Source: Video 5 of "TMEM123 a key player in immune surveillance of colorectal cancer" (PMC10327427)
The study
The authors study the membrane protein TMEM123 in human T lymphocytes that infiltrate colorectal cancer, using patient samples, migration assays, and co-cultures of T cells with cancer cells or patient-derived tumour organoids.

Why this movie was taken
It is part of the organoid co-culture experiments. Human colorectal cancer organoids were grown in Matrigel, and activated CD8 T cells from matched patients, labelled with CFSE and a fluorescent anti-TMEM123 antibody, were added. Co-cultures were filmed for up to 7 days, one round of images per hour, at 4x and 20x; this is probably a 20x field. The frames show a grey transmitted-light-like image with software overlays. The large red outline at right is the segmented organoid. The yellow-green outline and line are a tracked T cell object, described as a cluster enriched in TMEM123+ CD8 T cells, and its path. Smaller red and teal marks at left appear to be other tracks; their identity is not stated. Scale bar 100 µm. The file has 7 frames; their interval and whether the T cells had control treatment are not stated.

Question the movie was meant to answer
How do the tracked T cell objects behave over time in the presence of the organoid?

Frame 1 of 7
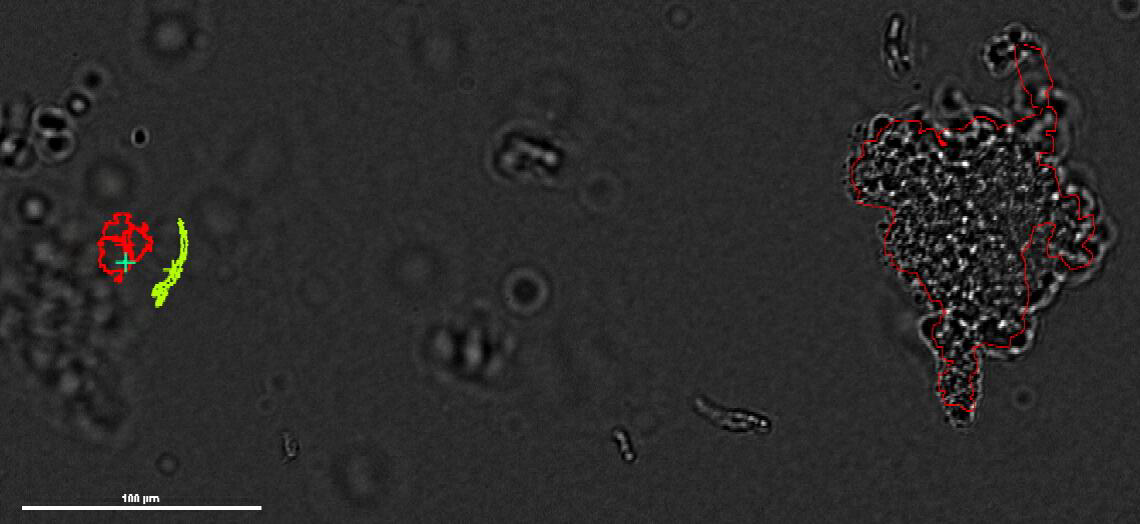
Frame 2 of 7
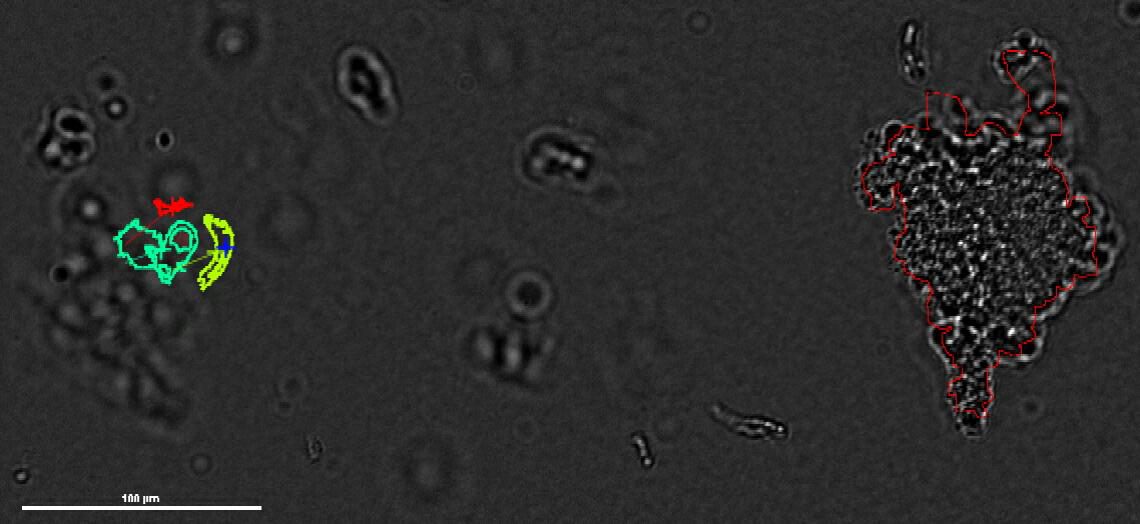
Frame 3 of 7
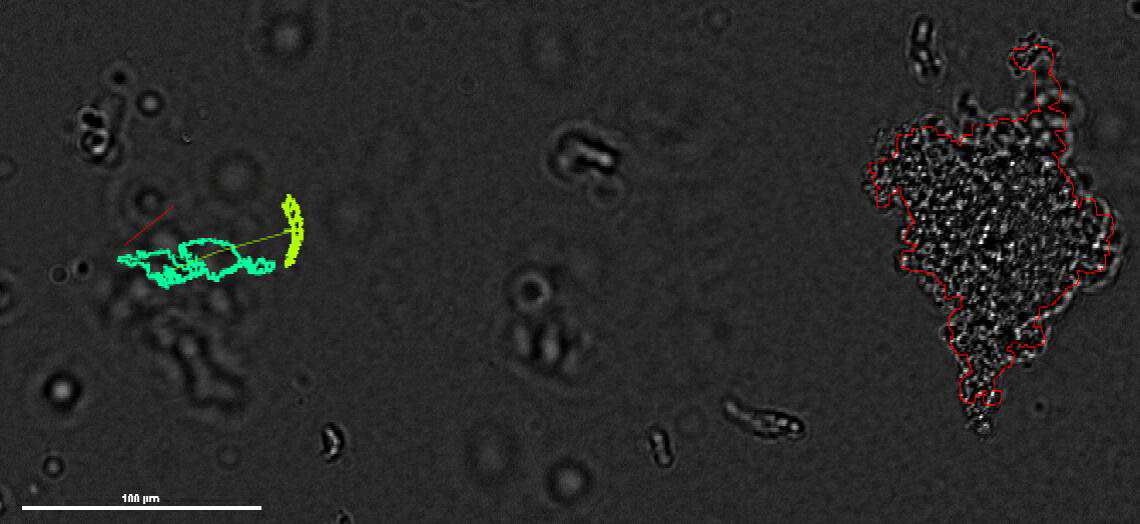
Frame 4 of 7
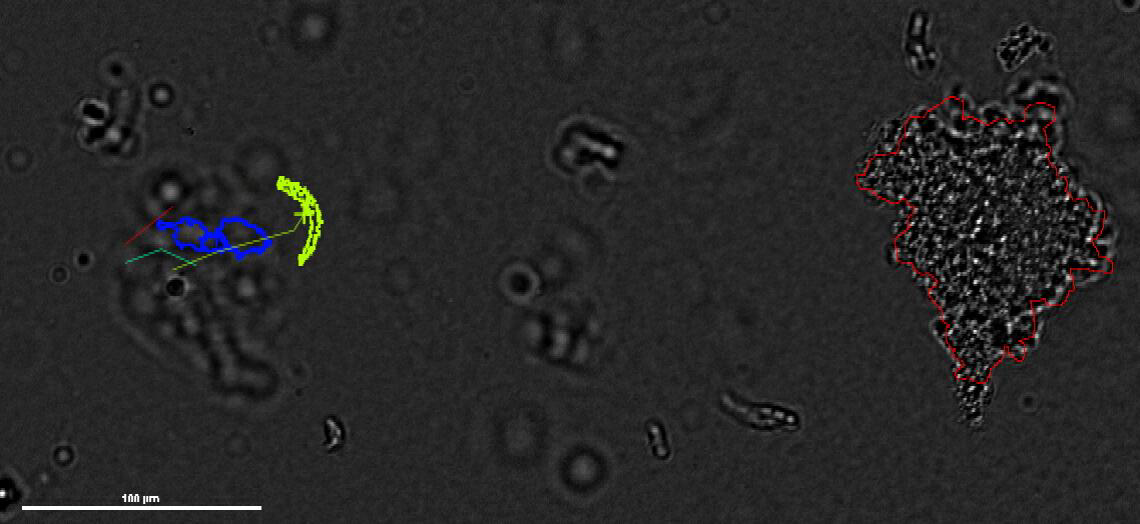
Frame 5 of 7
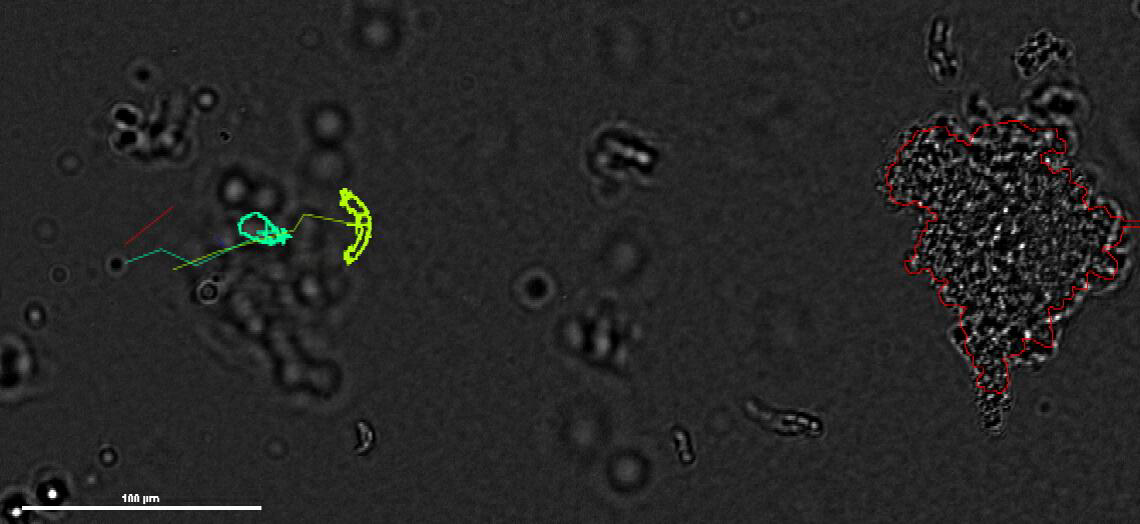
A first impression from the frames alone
Each body moves at a nearly fixed fraction of the cell group's speed, as if one shear profile keeps advancing. Seen: after I subtract the organoid stalk's own shift (approximate eye readings from the contact sheets), the striped body covers roughly half the group's step in most intervals. The doublet body covers about a third and the slender body near the organoid about a tenth, even though absolute steps vary several-fold. The group also overtakes slower bodies, including a dark ring first seen over it in frame 4. Inference: fixed ratios suggest steady layered sliding with the organoid near the still layer, more than independent crawling or local pulling. Known: independently crawling T cells should give scattered speeds and directions. An intact elastic gel should not easily allow such large relative displacement, so a yielding gel, a detached gel edge or overlying fluid are all possible. For the T cells, this would mean transport sets the encounter rate with tumour cells.

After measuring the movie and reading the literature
Tracked T cell cluster drifts with its surroundings
In one movie offered as T cells moving towards a tumour organoid, six of ten other objects in the field keep a nearly fixed share of one common rightward motion, including an object well apart from the cluster that moves almost exactly with it, so the tracked cluster is probably carried along rather than crawling.

What is missing comes first. There is no depth, bead, fluorescence or T-cell-free organoid movie, and no frame interval. The cause of the motion and the identity of the tracked cells therefore cannot be tested here, and none of the paper's four other movies is the same assay.

The movie is cited as clusters of T cells moving directionally towards an organoid. I registered the frames on the organoid and tracked eleven other bodies, one serving as reference. The group advances 47, 45, 33, 46, 78 and 205 px. An isolated, untracked disc, 81-91 µm away, advances 54, 50, 33, 43, 74 and 197 px; their horizontal separation hardly changes while both travel nearly 190 µm. The striped body takes 0.51-0.58 of the disc's step, the doublet 0.35-0.43, the slender body about a tenth. The first reader's eye estimates hold for those bodies.

The claim must be narrowed to counts. Six of ten bodies keep their share within a CV of 16%; four do not, three of them too slow to measure well. Nine of ten move the same way in every interval. For seven selected bodies one time course explains 98% of motion against 69% by shuffling; with ten, 89% against 81%. Separations that never use the organoid agree (0.79-0.95 without the last step). The two fast objects also converge by 12 µm vertically, so local motion is allowed.

Carriage by surrounding material is the best explanation (about 0.75). A layered shear profile is less secure than it first looked (about 0.4). Sharper bodies are slower (rho -0.69), but distance from the organoid does as well (-0.74), and after allowing for distance sharpness falls to p = 0.08. Conversely, mid-field bodies at similar distance range from about zero to 0.87, so distance alone also fails. Sharp bodies separating from the sharp organoid argue against parallax. By the first reader's own refuting criterion, a single clean shear profile is weakened.

The drawn track is unreliable: in frames 1-5 its outline sits on a crescent ahead of a blurred body, with erratic steps.

In the passages read, the paper reports no drift or matrix correction. Figure 7 and Fig. S7 show counts and stills. Passive dragging of immune cells by matrix is known and was corrected for in macrophage work. What is new is only this case. It questions one illustrative track, not the paper's whole-well counts. Tracking beads through the z-stacks, with and without T cells, would decide.

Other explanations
1. Independent chemotactic crawling of the cluster: about 0.08. Against: untracked bodies share its time course. Not excluded as a small addition (group ratio 0.88-1.07; 12 µm in y).

2. In-plane gel contraction or pull towards the organoid as the main form (a version of carriage): about 0.2. For: ratio rises with distance from the organoid (rho -0.74; partial -0.63). Against: six mid-field bodies at x 440-622 show no significant order with x (rho -0.43, p 0.40) and range from -0.04 to 0.87.

3. Free fluid or floating layer (a version of carriage): about 0.15. Cannot be tested without a frame interval.

4. Optical parallax from changing illumination angle: about 0.08. It would grade motion by blur. Against: the sharp crescent shifts 19 µm relative to the sharp organoid in frames 1-5; 190 µm would need an implausible angle (inference).

5. Stage drift or registration: about 0.02. It shifts everything alike and cannot give different shares.

6. Overlay error: true of the drawn track, not of the underlying motion. The outline lies on a crescent ahead of a blurred body in frames 1-5 and on cells in 6-7, with ratios 0.63, 1.37, 0.79, 0.60, 0.22, 1.16.

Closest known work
Nearest: PMC6478854 (opened). Macrophages on collagen are passively dragged with matrix beads, and tracks are corrected for this before active migration is claimed. Same: immune cells carried by moving matrix towards a target. Differs: fibroblast-driven collagen, bead reference, active migration shown.

PMC5018081 (opened): kidney cell tracks corrected for bulk and spatially varying tissue movement. Differs: growing organ.

PMC11069407 (opened): collagen contracts towards glioblastoma spheroids before invasion. Differs: there deformation decays with distance from the spheroid; here bodies farther from the organoid tend to move more.

PMC9849137 (BEHAV3D, opened): T cells tracked with patient organoids in medium with 2.5% BME; no 'drift' passage returned.

Left as new: that this movie's tracked cluster shares its motion with untracked bodies in the same field, each with its own share. Ten searches found no such report, which is a limited search.

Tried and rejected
Fine-texture matching of the organoid failed across focus changes (scores 0.2-0.3); envelope matching replaced it (0.72-0.96). A lower-organoid reference gives similar ratios. The overlay centroid was rejected as a group marker. Envelope tracking slipped for the ring and lower disc, so intensity tracking was used. A far-left cluster could not be matched in frame 7 and was left out. Frame-7 slender and top-rod positions differ by about 10 px between trackers.

Corrected from my first draft: the isolated disc is 81-91 µm from the group's sphere, not 70; the sharpness correlation had left out the ring and group, and including them weakens it; sharpness does not survive control for x at 5%; the 98% shared mode was for selected bodies. Depth shear was lowered from 0.6 to 0.4.

